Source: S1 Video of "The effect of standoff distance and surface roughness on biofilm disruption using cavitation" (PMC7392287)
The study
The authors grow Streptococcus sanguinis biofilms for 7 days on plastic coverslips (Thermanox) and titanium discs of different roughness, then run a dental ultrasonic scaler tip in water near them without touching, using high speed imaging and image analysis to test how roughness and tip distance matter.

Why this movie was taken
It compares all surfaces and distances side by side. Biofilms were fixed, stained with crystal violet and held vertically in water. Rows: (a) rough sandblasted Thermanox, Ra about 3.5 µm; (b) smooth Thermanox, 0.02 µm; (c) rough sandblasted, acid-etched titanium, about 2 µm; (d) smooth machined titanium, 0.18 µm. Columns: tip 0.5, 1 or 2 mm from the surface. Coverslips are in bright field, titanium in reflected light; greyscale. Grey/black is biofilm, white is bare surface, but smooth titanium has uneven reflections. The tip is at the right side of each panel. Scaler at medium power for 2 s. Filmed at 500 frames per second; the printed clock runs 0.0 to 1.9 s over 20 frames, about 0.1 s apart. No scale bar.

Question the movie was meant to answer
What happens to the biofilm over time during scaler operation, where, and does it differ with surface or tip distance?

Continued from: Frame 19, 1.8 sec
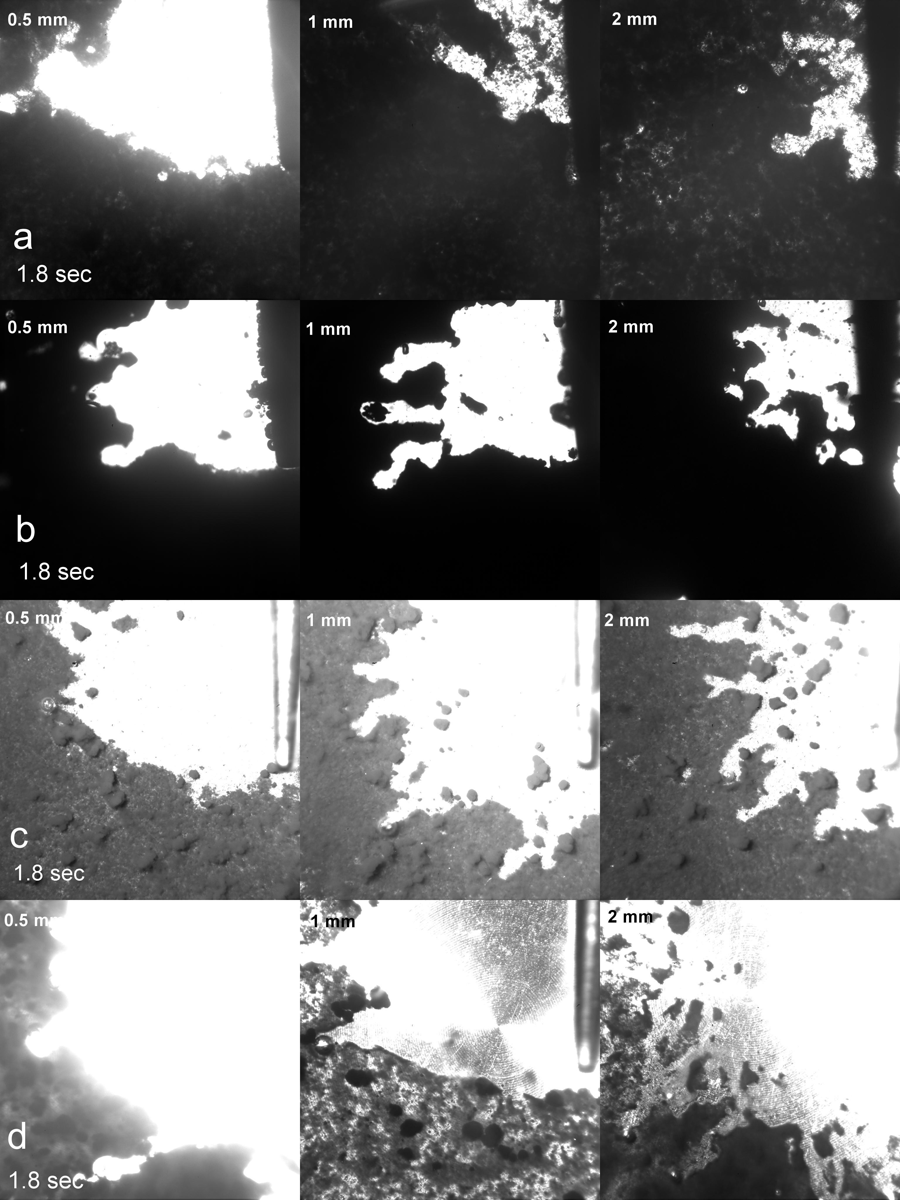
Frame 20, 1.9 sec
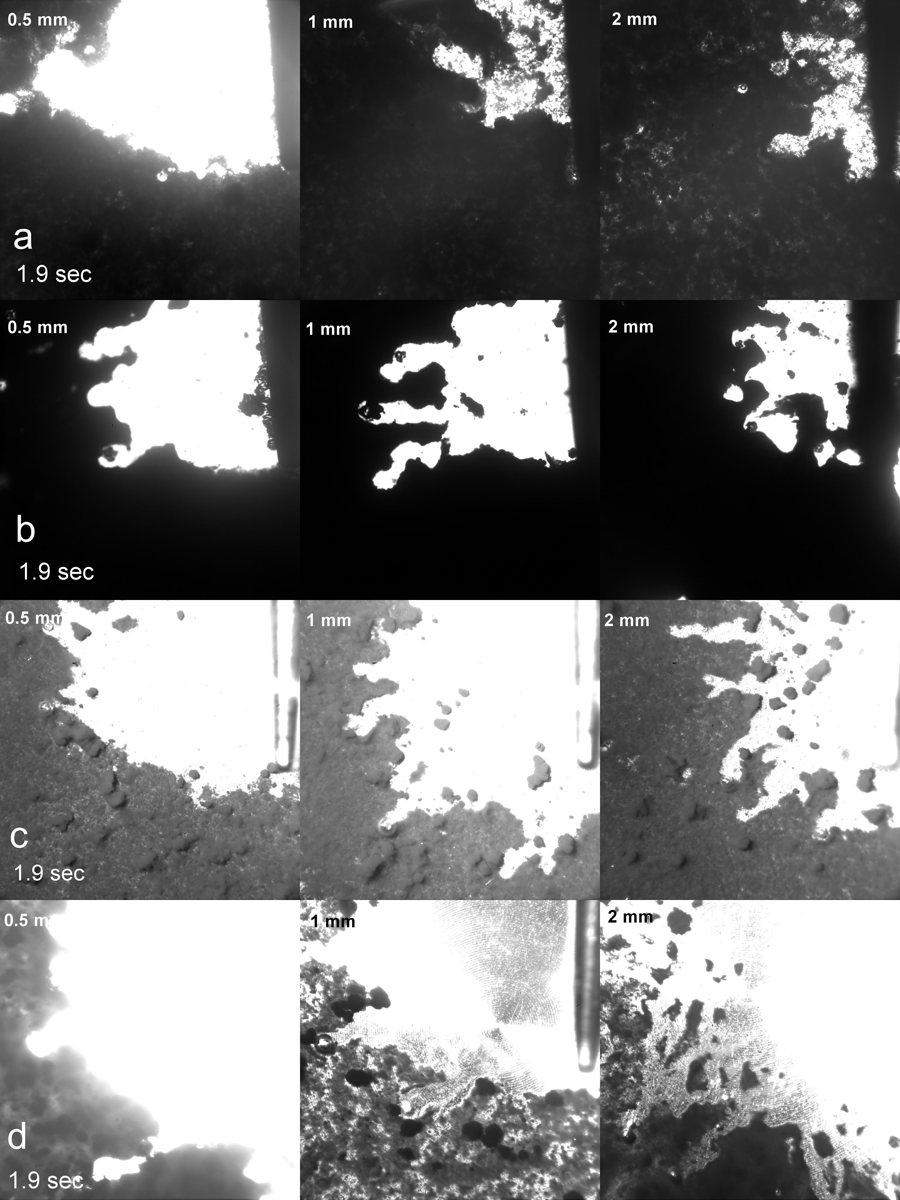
The biofilms are still failing as the record ends, so removal has not reached a limit on every surface. On smooth titanium at 1 mm, part of the margin that had drawn back at 1.8 s lies flat again in nearly its earlier outline, so that part was folded rather than freed. Beside it, a patch is lost down into the film, leaving a ragged, branched edge with round aggregates still in place. Folding of a loose margin followed by local rupture fits better than one sheet peeling away. At 2 mm, its islands change little.

On smooth Thermanox, bubble clusters sit in the heads of the lower channel at 0.5 mm and of the upper and middle channels at 1 mm. At 2 mm the lower opening widens again with bubbles at its corner, supporting a loosened, cohesive flap. Rough Thermanox at 1 mm now does something similar: part of its diagonal strip darkens while bare plastic shows nearby, so loose film probably shifted.

Rough titanium barely changes and keeps its mounds at 1 and 2 mm. Overall, 0.5 mm has cleared most on both plastics, but rough titanium has cleared more at 1 mm than at 0.5 mm (about 49% against 40% of the field), so initial film structure and local bubble contact matter as well as distance and roughness.

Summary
Streptococcus sanguinis cells hold these seven-day films together with surface adhesins and a shared matrix. The cells are fixed and cannot respond, so every change is mechanical failure within the film or at its attachment. At 0.0 s the films are attached but unequal: smooth Thermanox carries nearly opaque film, rough Thermanox has gaps, rough titanium a lawn with mounds, and smooth titanium patchy networks and aggregates. Most films rupture beside the tip within 0.1 s. By 0.6 s wide clearings have opened at 0.5 mm, and narrow channels, some headed by bubble clusters, cut into smooth Thermanox film. Oscillating or collapsing bubbles probably tear the film through local shear and jets. From 0.7 to 1.2 s, holes merge on smooth Thermanox at 2 mm and smooth titanium at 2 mm breaks into islands. Rough Thermanox at 1 mm yields mainly from 1.1 s. Loosened film also moves without leaving: holes close and reopen, and the lower margin of smooth titanium at 1 mm folds back at 1.4 s, returns, folds again at 1.8 s and loses a patch by 1.9 s. Many mounds on rough titanium remain anchored at 1 and 2 mm.

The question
The movie answers partly. It shows clearly that film is lost without tip contact, first beside the tip, then outward by merging holes and channels (0.1, 0.6 and 1.2 s). On both plastics 0.5 mm ends with the most clearing (about 45% of the field on rough, 29% on smooth), but distance does not rank every panel: rough titanium ends with more cleared at 1 mm (about 49%) than at 0.5 mm (40%), rough Thermanox clears earlier at 2 mm than at 1 mm (0.6 s), and smooth titanium at 2 mm loses extensive film late (0.8–1.9 s). Rough Thermanox resists at 1 and 2 mm, yet rough titanium clears widely, so there is no consistent roughness effect. One film per condition, unequal starting cover and uneven titanium reflections prevent firm comparison; replicates and normalised areas are needed. Because flaps cover and uncover the surface, a single frame also misstates what has been removed.

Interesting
1. Many mounds on rough titanium survive at 1 and 2 mm while the lawn between them goes (0.6–1.9 s), but survival is not absolute: a large mound is torn off at 1 mm by 0.6 s and another at 0.5 mm at 1.5 s. Large aggregates may adhere better, or bubbles may miss them. I am confident that many survive, not why. Confocal matrix staining and force measurements on mounds and lawn, with bubble tracking, could separate these.

2. Openings close and reopen. On smooth Thermanox at 2 mm a hole vanishes at 0.9–1.0 s and returns at 1.1 s with almost the same outline; the 1 mm middle channel darkens at 1.1 and 1.7 s; a gap at 0.5 mm is re-covered at 1.5 s; smooth titanium margins fold and return. Loosened film probably flaps, so adhesion fails before cohesion. Confidence is fairly high for the hole that regains its outline, lower where bubbles could also darken the gap. Side-view imaging, and live films with matrix enzymes (DNase or glucan-degrading), would test this and whether fixation creates the toughness.

3. Some films resist, then yield late (rough Thermanox at 1 mm, from 1.1 s; a patch of smooth titanium at 1 mm, 1.9 s). Repeated folding may fatigue the matrix, or a bubble cluster may simply arrive late. Confidence in either is low. Full-rate bubble tracking and interrupted exposures, with stiffness measured between bursts, could distinguish them.

